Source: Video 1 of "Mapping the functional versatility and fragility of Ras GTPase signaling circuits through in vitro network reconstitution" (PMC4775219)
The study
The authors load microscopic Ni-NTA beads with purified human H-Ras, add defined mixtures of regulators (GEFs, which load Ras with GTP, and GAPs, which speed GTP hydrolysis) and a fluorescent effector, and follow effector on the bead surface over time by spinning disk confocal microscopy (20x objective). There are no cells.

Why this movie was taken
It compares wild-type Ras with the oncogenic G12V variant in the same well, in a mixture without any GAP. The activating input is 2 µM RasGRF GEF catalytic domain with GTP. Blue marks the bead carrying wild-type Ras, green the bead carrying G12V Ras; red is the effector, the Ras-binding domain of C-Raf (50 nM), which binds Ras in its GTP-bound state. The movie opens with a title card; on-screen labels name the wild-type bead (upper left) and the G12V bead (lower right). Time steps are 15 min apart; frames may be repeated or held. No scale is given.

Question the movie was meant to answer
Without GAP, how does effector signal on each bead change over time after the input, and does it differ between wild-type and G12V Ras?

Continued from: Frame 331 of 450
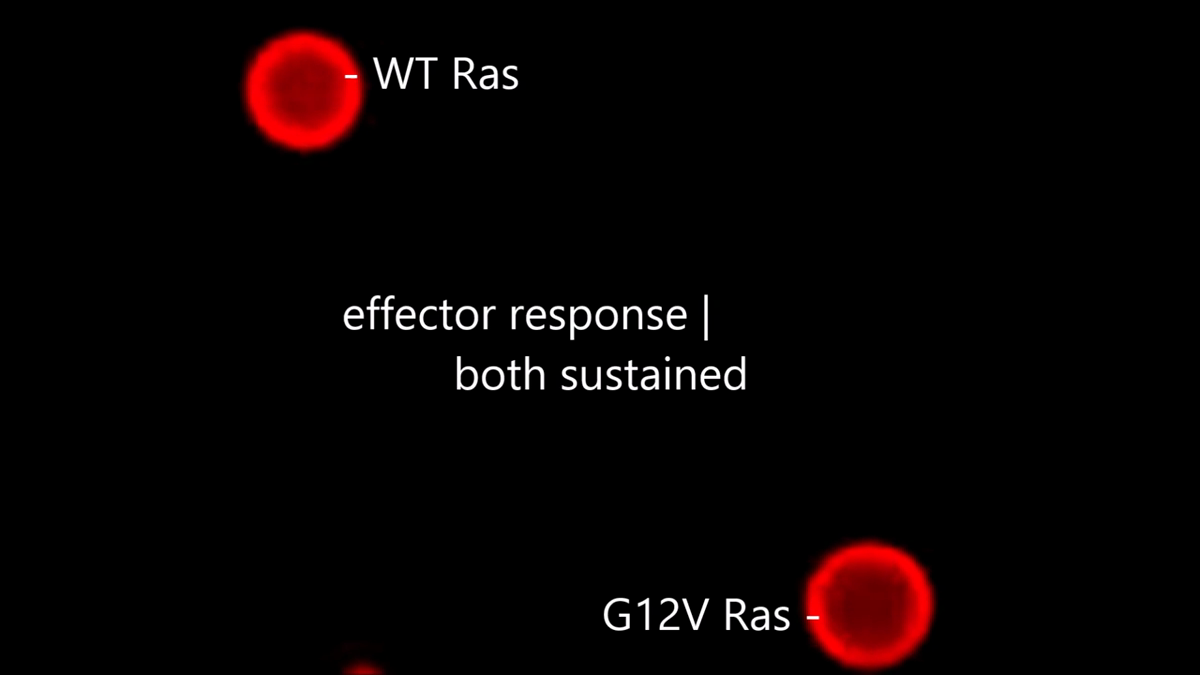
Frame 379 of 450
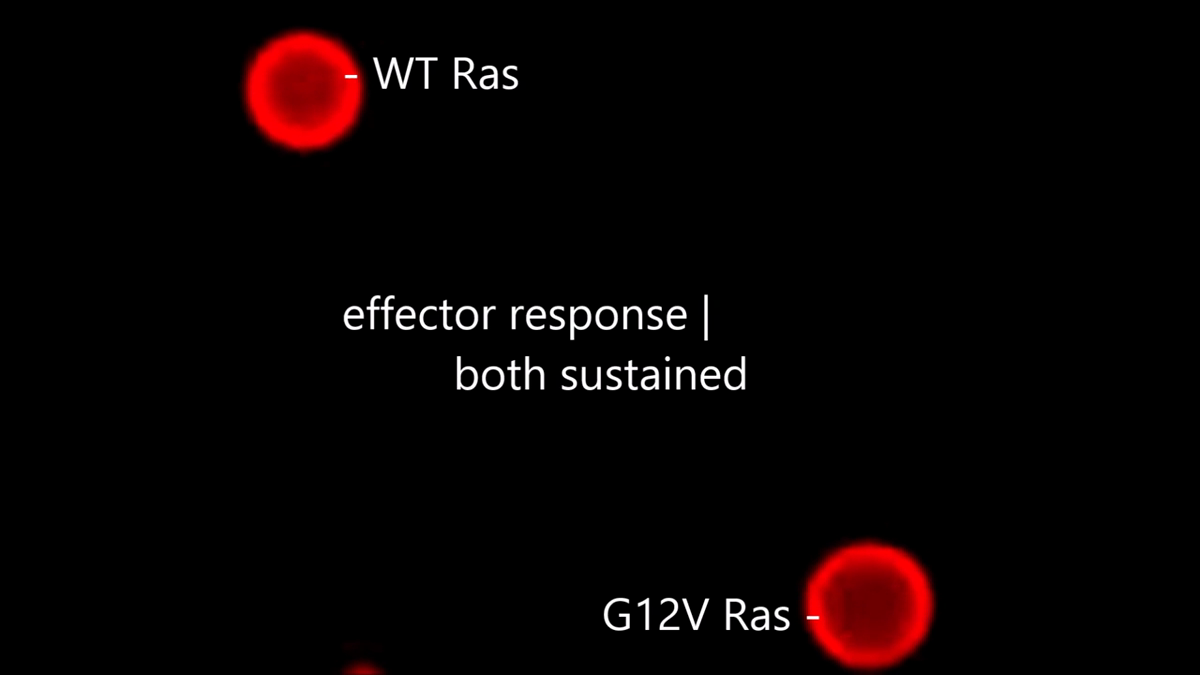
Both Ras populations stay switched on, with no sign of a decline. The Raf Ras-binding domain remains on the wild-type and G12V rims throughout, and the dimmer bead interiors, which are further from display saturation, creep up by about 5% on both. The wild-type rim thickens very slightly, in keeping with the last of its rise.

Because the effector binds reversibly, its persistence means that Ras-GTP is being maintained. On the wild-type bead RasGRF probably keeps reloading whatever intrinsic hydrolysis removes, while G12V should need less reloading. At one image per 15 minutes this interval runs from about 2.5 to 4.5 hours after the first effector image, so the lack of a fall argues against marked GTP depletion, bleaching or Ras loss so far.

Wild-type Ras thus behaves like the oncogenic form when GAP is absent. This fits the idea that GAP resistance is the main distinction, but only a matching mixture with GAP would test it.

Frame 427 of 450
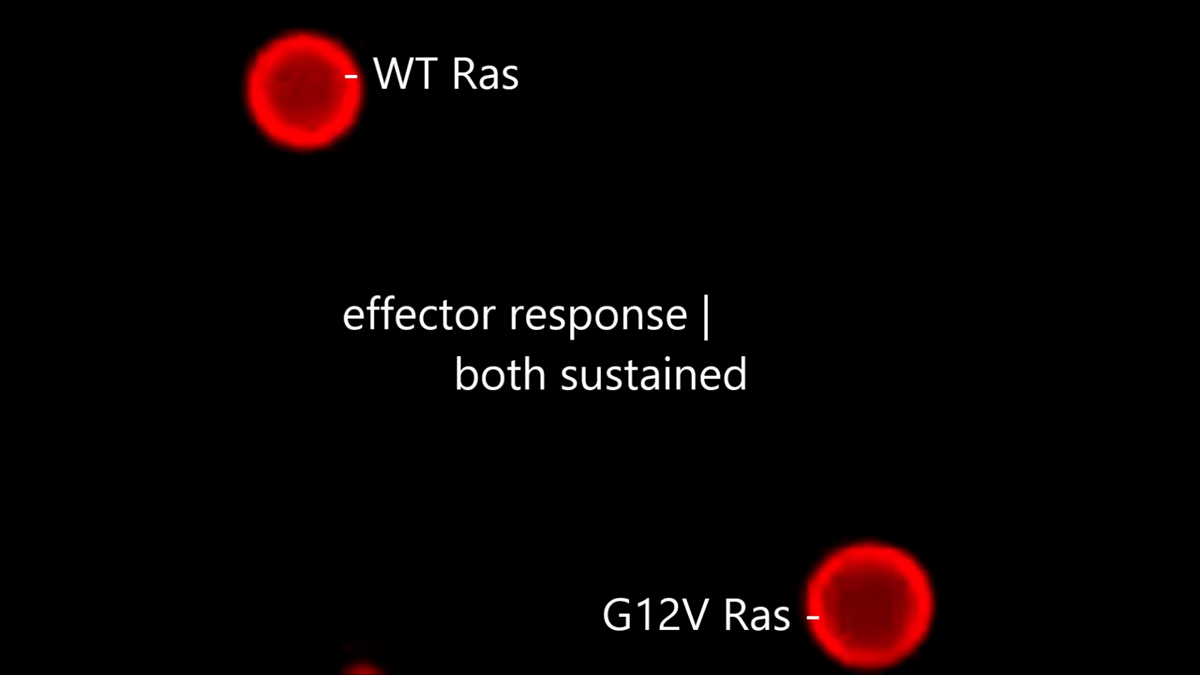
Both Ras populations stay largely active, but wild-type Ras has begun to lose effector slowly while G12V has not. Between about 4.5 and 6.5 hours after the first effector image, the wild-type coat drops by roughly 5%, in rim and interior alike, and its rim narrows. The G12V coat stays level or gains very slightly. The wild-type bead keeps its size and position, so a focus change is unlikely, and bleaching or a general loss of GTP should have touched G12V too.

The difference fits the two switches. Wild-type Ras slowly hydrolyses its GTP and stays on only while it is reloaded, so a gradual loss of RasGRF activity over hours would show there first; G12V holds its GTP longer and would hardly notice. Slow release of Ras from this one bead could look the same, and the movie cannot tell these apart.

The fall is small beside the response. Without GAP, intrinsic hydrolysis still does not return wild-type Ras to the off state while GEF and GTP remain. Near-saturated wild-type rims mean the true loss could be somewhat larger than it appears.

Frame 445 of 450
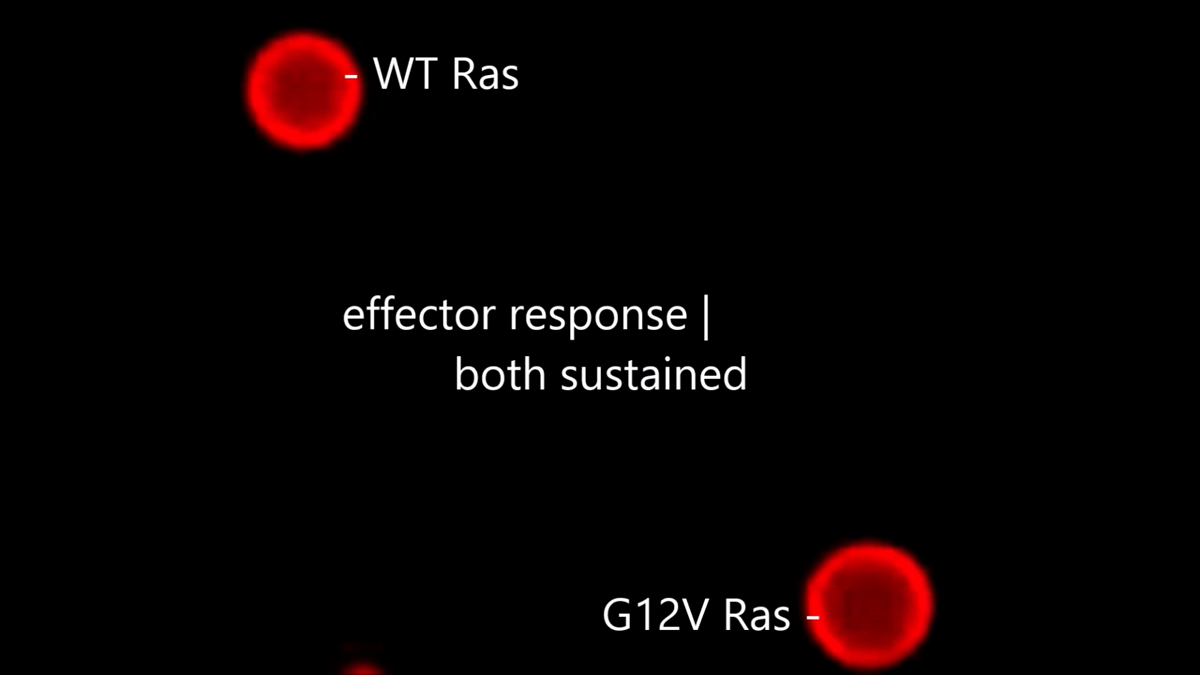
Wild-type and G12V Ras both remain switched on to the end, about 7.25 hours after the first effector image, but the slow wild-type decline continues. The wild-type coat loses about another 3%, making roughly 8% since its peak, with rim and interior fading together, while the G12V coat holds steady. Because the loss persists over many images on one bead only, it is more than image noise.

This may be the first visible sign of a difference in turnover. Wild-type Ras probably still hydrolyses GTP and depends on reloading, whereas G12V may mostly hold the GTP it has, so weakening RasGRF would lower only wild-type Ras. Loss of Ras from the wild-type bead is the main alternative. Adding fresh RasGRF late should restore the wild-type coat in the first case and not in the second. Removing RasGRF at the plateau would test the turnover directly, since wild-type Ras should then lose effector faster; adding excess GDP with the GEF still present would be less clear, because the GEF would strip GTP from both.

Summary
Ras signals when GTP replaces GDP and reshapes its switch regions so that the Raf Ras-binding domain can dock. Here RasGRF catalyses that exchange, no GAP is present, and effector on each bead reports Ras-GTP. The title card runs to about frame 208. At frame 211 the wild-type and G12V beads show their identity markers, and at frame 271, with effector displayed alone, both are essentially off, apart from a barely detectable trace on G12V.

Each effector image is held for six frames, so with 15-minute steps frames 271 to 445 span about 7.25 hours. Both coats appear by 15 minutes (frame 277), brighten strongly by 30 minutes (frame 283), and reach half of their plateau after about 20 minutes on G12V and 24 minutes on wild type. Both are near plateau by about 2.5 hours (frame 331). G12V then holds level to the end, while wild type peaks at about 4.5 hours (frame 379) and slowly loses about 8% by frame 445. RasGRF probably keeps reloading wild-type Ras as it slowly hydrolyses GTP, while G12V should need less reloading.

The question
Without GAP, effector rises on both beads and stays high for hours. Frame 271 shows the near-off state, frames 271 to 283 the nearly parallel rise, and frames 331 to 445 the sustained phase. The movie answers clearly for the shape of the response: both are sustained, with only small differences, a slight early lead for G12V and a slight late decline on wild type. It answers only partly for size, because the wild-type rim is close to display saturation, Ras density is unknown, and only one bead of each type is shown. The result fits GAP resistance as the main distinction. The paper's companion Video 2 supports this: with 1 µM NF1-GAP, wild-type effector rises, peaks about 75 minutes after the first effector image and is almost gone by 7 hours, while G12V stays high.

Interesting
1. Wild-type Ras loses effector slowly after about 4.5 hours while G12V does not. RasGRF losing activity would expose wild-type hydrolysis; Ras release from that bead could look the same. Confidence in the fall is high for this bead, in its cause low. Fresh RasGRF late in the run, and the identity marker followed over time on many beads, would separate these.

2. G12V carries a faint effector trace before the main rise and is slightly ahead at 15 minutes. Both would fit Ras-GTP kept through purification; in other work, purified recombinant H-Ras G12V carried about 29% GTP [PMC12719659]. Marker bleed-through could explain the trace, and Ras density or bead position the lead. Confidence is low. Measuring bound nucleotide by HPLC, and imaging a marker-only bead, would help.

3. Effector takes over an hour to approach its plateau despite 2 µM GEF. Exchange may be fast while delivery of 50 nM effector to dense Ras limits the rise. Confidence in the gradual rise is high, in its cause low. Beads preloaded with a non-hydrolysable GTP analogue would show binding alone; varying effector concentration and bead number would test supply.

4. An unlabelled object at the lower edge is effector-bright before either bead responds, loses most of its signal in the first hour as they brighten, and persists as a small remnant. It could be an aggregate releasing effector, or something drifting out of view or focus. Confidence is low. A wider field, z-stacks and photobleaching recovery would help.

